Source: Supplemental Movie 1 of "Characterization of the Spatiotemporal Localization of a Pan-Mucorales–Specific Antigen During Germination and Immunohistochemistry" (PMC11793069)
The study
The authors use a monoclonal antibody, TG11, raised against an extracellular polysaccharide of Mucorales moulds, to examine where and when its antigen is present on fungal cells in culture and in infected mouse lung tissue.

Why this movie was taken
It follows one living cell of Rhizopus arrhizus var delemar (reference strain 99-880), complementing images of fixed cells. Spores were first swollen for 2.5 h at 37 °C, then loaded into a microfluidic chamber with U-shaped traps, 10 µm high, and perfused with glucose medium containing calcofluor white (CFW, a chitin-binding dye) and Cy5-labelled TG11. Single panel: fluorescence over a transmitted-light image; blue is probably CFW and yellow probably TG11-Cy5 (colours inferred, not stated). One frame every 20 min; the printed clock (hours:minutes) runs from 00:00 to 02:00, counted from the start of imaging. Scale bar 10 µm.

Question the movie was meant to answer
Is TG11 antigen detectable on a living cell during germination and growth, and if so, when and where?

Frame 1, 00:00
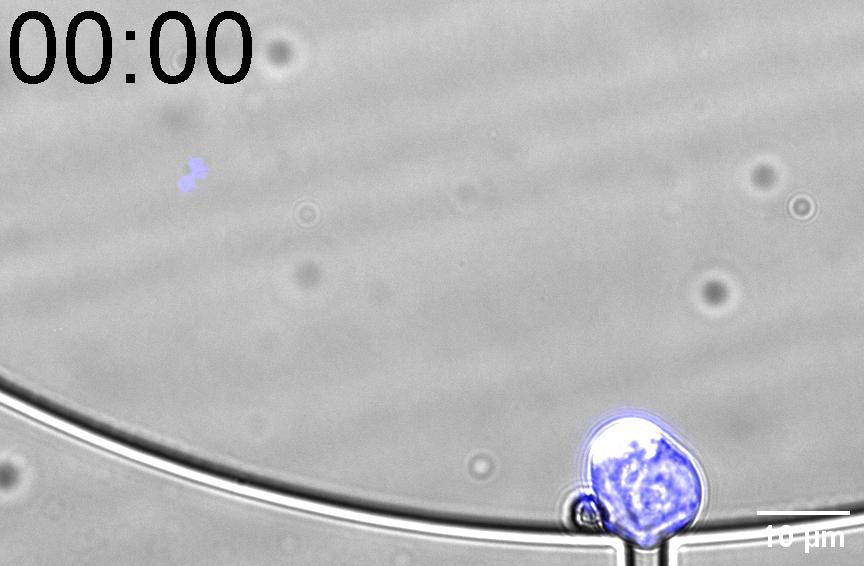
The cell is a Rhizopus sporangiospore late in swelling, with no germ tube yet. It is about 12 by 14 µm, against about 5 µm for resting spores of this strain and 13 µm for fully swollen ones [PMC6158513], so it has already taken up water and added wall during the warm pre-incubation. It sits at the mouth of the trap's narrow outlet, where perfusion probably holds it and draws its lower end to a point, while delivering glucose, calcofluor white (CFW) and antibody.

In Mucorales generally, a spore leaves dormancy by growing in all directions under turgor, then polarises: vesicles carry wall-building enzymes and polysaccharides to one site, which pushes out as a germ tube and extends at its tip into a coenocytic hypha. CFW reports chitin, and probably chitosan, in the wall; TG11 reports an extracellular polysaccharide exposed where antibody can reach it.

CFW already labels the whole cell and glows beyond the outline only around a sharply bounded cap facing the open chamber. That cap could be thicker or newly made wall, perhaps a future outgrowth site. No separate TG11 signal can be made out, but the cap is saturated to white, which CFW alone cannot produce: it needs either bright transmitted light or TG11 on top of CFW. Antigen on the cap therefore cannot be excluded, while the rest of the surface shows none. The experiment asks whether antigen appears once growth becomes polarised, and where. The small body beside the cell may be an unswollen spore or debris.

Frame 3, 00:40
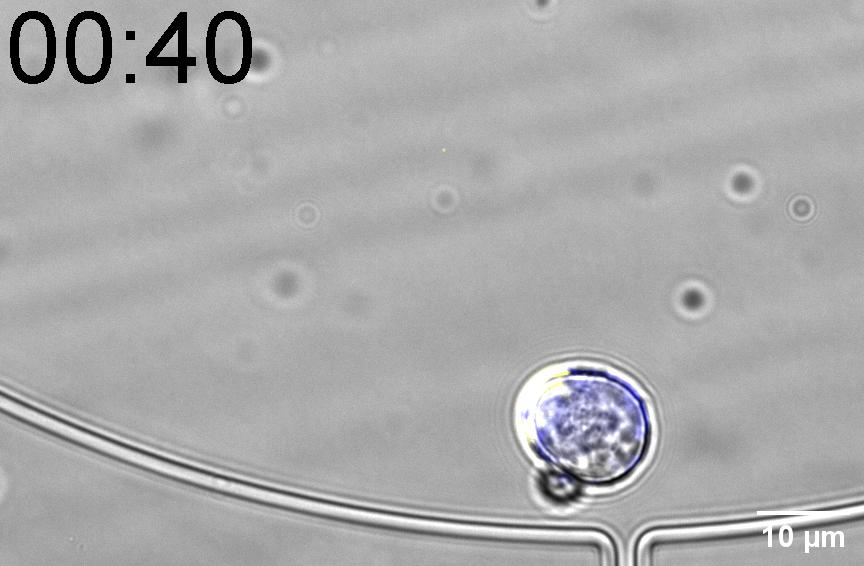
The spore is still without a germ tube, but one flank is already different from the rest: it stands roughly 1.5 µm outside the circle described by the opposite rim, making the cell slightly egg-shaped, and it now carries the first clear TG11 antigen. Signal edges a bright crescent on the flank above the attached small body; at 00:20, with the cell still seated in the outlet, there was at most a tiny hint within the cap. Antigen may be being secreted or unmasked there first, perhaps where wall is being remodelled before outgrowth. Gradual antibody binding could also contribute, and the crescent's white may itself combine CFW, TG11 and transmitted light, so the antigen may extend further than its visible edges.

The cell came free of the outlet between 00:20 and 00:40 and turned by about 30-40°. The small body turned with it and therefore adheres to its surface. The bright cap turned too, ending as this crescent at about the same angle from the body, so it belongs to the cell and not to the lighting or the outlet; whether it marks a germination site remains unproven. The pointed lower end has rounded up, so part of the earlier 14 µm length was probably deformation. The body is now about 13 µm across, and focus has changed too much to judge net swelling.

CFW picks out part of the rim opposite the crescent, consistent with a chitin-containing wall. Its weaker signal over the cell body need not mean chitin loss.

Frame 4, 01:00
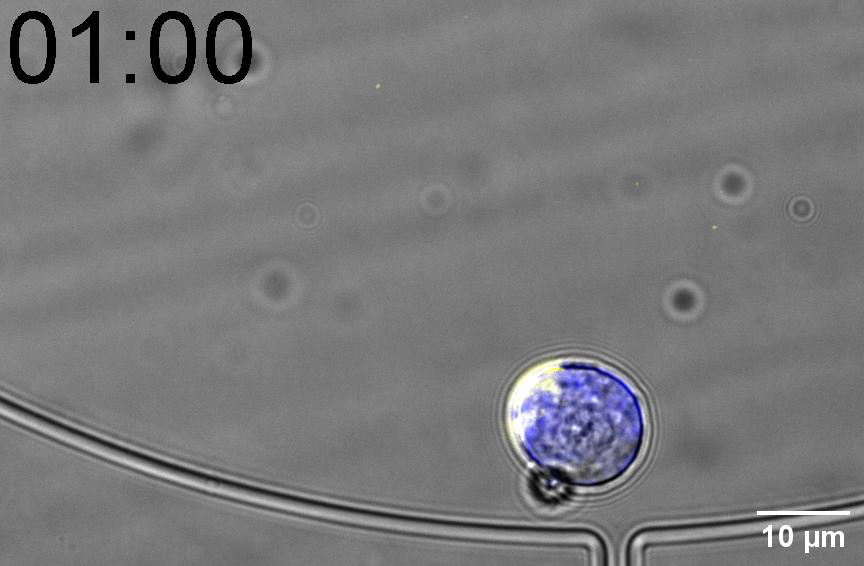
The spore has no germ tube and keeps the same slightly egg-shaped outline, but TG11 antigen now shows more clearly over one side of its surface. Signal that only edged the crescent at 00:40 now tints much of that flank, from the pole facing the open chamber toward the attached small body, while the opposite rim shows CFW alone. Antibody should reach most of the perfused surface, so this asymmetry suggests that the polysaccharide is locally secreted or unmasked, perhaps where the wall is being remodelled. The transmitted light is dimmer, however, so neither the stronger TG11 tint nor the stronger CFW over the cell body proves accumulation.

The cell body is about 13 µm across, at most a few tenths of a micrometre wider than at 00:40. The labelled flank still stands roughly 1.5 µm outside the circle of the opposite rim, no further than before, so antigen signal has spread over this shoulder without visible new outgrowth there.

If this antigen signal is real, it precedes visible germ-tube emergence; whether it predicts the outgrowth site is still open.

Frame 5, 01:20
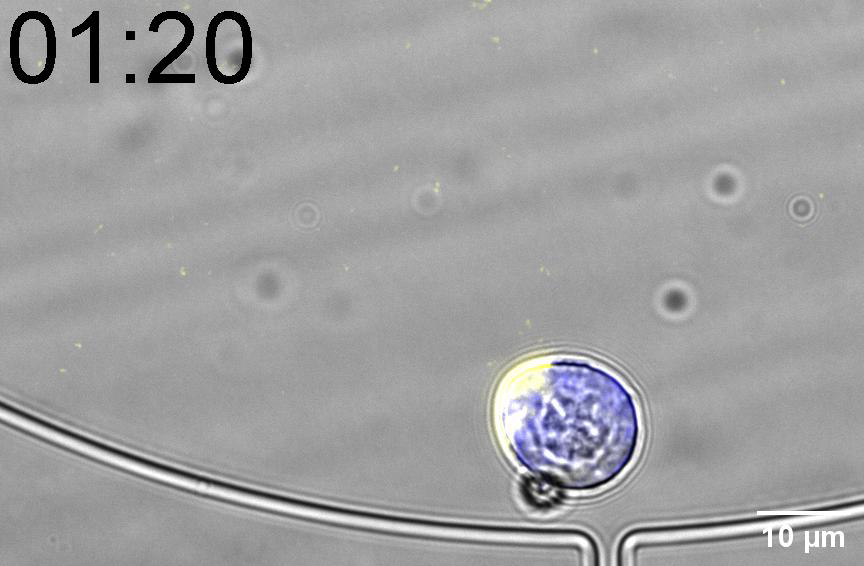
The spore is still swelling as a whole: its body has widened from about 13.1 to 13.8 µm since 01:00. The TG11-labelled flank has moved out with it, perhaps slightly more than the rest, so the broad shoulder present since 00:40 persists and there is still no germ tube. Most of the cell's lengthening on that side is explained by this overall swelling and by TG11 glow, so the outline alone does not show that polarised growth has begun; the molecular asymmetry is ahead of the change in shape.

TG11 signal is stronger and now continuous around the shoulder, covering roughly a quarter of the rim, and still stops abruptly where the CFW-only rim begins. This supports the earlier idea that antigen marks a distinct wall domain, perhaps the future outgrowth site. Probably vesicles are delivering wall enzymes and polysaccharide to this patch, where softer new wall would yield to turgor and expose antigen. Rupture of an outer spore layer, uncovering antigen beneath, would also give the sharp border.

More TG11 specks appear, about twenty against three at 01:00, some near the flank but others scattered across the chamber, so shed antigen cannot be distinguished from antibody aggregates or background. Brighter transmitted light prevents comparison of CFW intensity.

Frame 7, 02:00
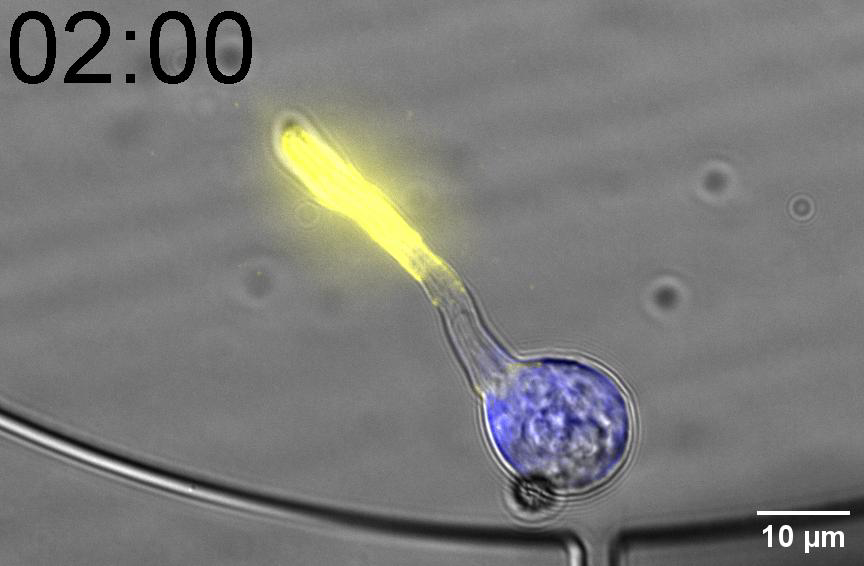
The spore has germinated, and its germ tube switched from bearing no detectable antigen to bearing a great deal. At 01:40 a tube about 13 µm long had emerged through the TG11-labelled flank, confirming that patch as the outgrowth site, yet the tube and its tip were bare: TG11 stayed on the spore, on both sides of the neck. By 02:00 the tube is about 35 µm long, having grown at about 1.1 µm/min over the last 20 min. The spore has not shrunk, so water uptake and new wall must sustain the added volume.

TG11 now labels roughly the distal 20 µm intensely. The bare proximal stretch is about as long as the whole tube was at 01:40, with ragged patches over the last few micrometres before the border and a thin line left at the neck. Because tip growth leaves older wall behind, antigen has mainly been added with wall made after about 01:40. Masking or shedding of once-labelled older wall fits poorly, since that wall was bare when young, and slow antibody binding should have favoured the older wall. Export probably rose, or the polysaccharide changed, after the first stretch formed. The last micrometre at the apex is less labelled, perhaps because antibody binding lags growth by about a minute. The surrounding glow may be loose antigen or out-of-focus light.

At 01:40 specks and a faint TG11 haze also filled part of the chamber. These and the flank label, including its white crescent, have now largely gone; rescaling to the bright tube probably explains much of this. CFW remains on the spore and the first few micrometres of tube.

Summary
A Rhizopus spore germinates by switching from swelling in all directions to growth at one site, where turgor pushes out newly built wall. At 00:00 the spore was already swollen and CFW-labelled, with a bright cap in which TG11 could be neither separated nor excluded. By 00:40 it had left the outlet and turned, the cap turning with it, and clear TG11 edged that flank, which stood about 1.5 µm proud of the opposite rim. At 01:00 and 01:20 the signal strengthened and spread over this flank while the body widened from about 13 to 14 µm. By 01:40 a germ tube about 13 µm long had emerged through the labelled flank, but the tube itself carried no detectable TG11. By 02:00 it was about 35 µm long, growing at about 1.1 µm/min, and TG11 strongly labelled its distal 20 µm or so, leaving bare roughly the stretch that existed at 01:40. CFW stayed mainly on the spore.

The spore did not shrink, so the cell took up water and built wall as it elongated. The simplest model is that antigen is first exposed on the germination patch, is absent or hidden on the first tube wall, and is then exported with new wall once the hypha is established. Secretion itself was not seen. In other work, TG11 antigen is released after germination and is strongest at the growing edge of a Lichtheimia colony [PMC10739493].

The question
Yes, for this one cell. TG11 antigen is detectable in two phases: on the flank that later grows out, clearly from 00:40 to 01:40, and on the distal germ tube at 02:00, far more strongly. Between them, at 01:40, the young tube was bare although antibody was present and labelling the flank. The start of the first phase is insecure, because the cap saturates at 00:00 and antibody may bind gradually. Display brightness changes between frames, so the fading of flank, specks and haze at 02:00 does not prove antigen loss. Specks and a haze at 01:40 also show signal away from the cell. There is no isotype-antibody control.

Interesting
First, the germination side may be set early. Using the attached body as a landmark, the bright cap at 00:00, the TG11 flank and the tube all lie roughly 100-115° from it, even though the cell turned by 30-40° between 00:20 and 00:40. The mark therefore belongs to the cell; confidence is moderate that it is a polarity site and low that it already carried antigen at 00:00. Image many spores by fluorescence alone, with a polarity or vesicle marker.

Second, TG11 begins abruptly and raggedly along the tube at 02:00, close to where the tip stood at 01:40. Confidence is high in the border and moderate in its cause: export or exposure that started late. Later masking or shedding of older wall would require it to have been labelled between frames. A coat made elsewhere and carried forward is less likely but not excluded. Image every minute, pulse-label with two TG11 colours, and add antibody only after growth to check whether bound antibody changes the coat.

Third, CFW barely labels the tube beyond its first few micrometres. The TG11 overlay does not hide the dye, because the bare stretch lacks it too. Fixed R. arrhizus germ tubes stained evenly with CFW in another study [PMC12239770], so young living wall may bind less dye, contain less accessible chitin, or fall below this display's range; confidence is low to moderate. Compare separate raw channels, omit TG11, and stain with a chitosan probe.

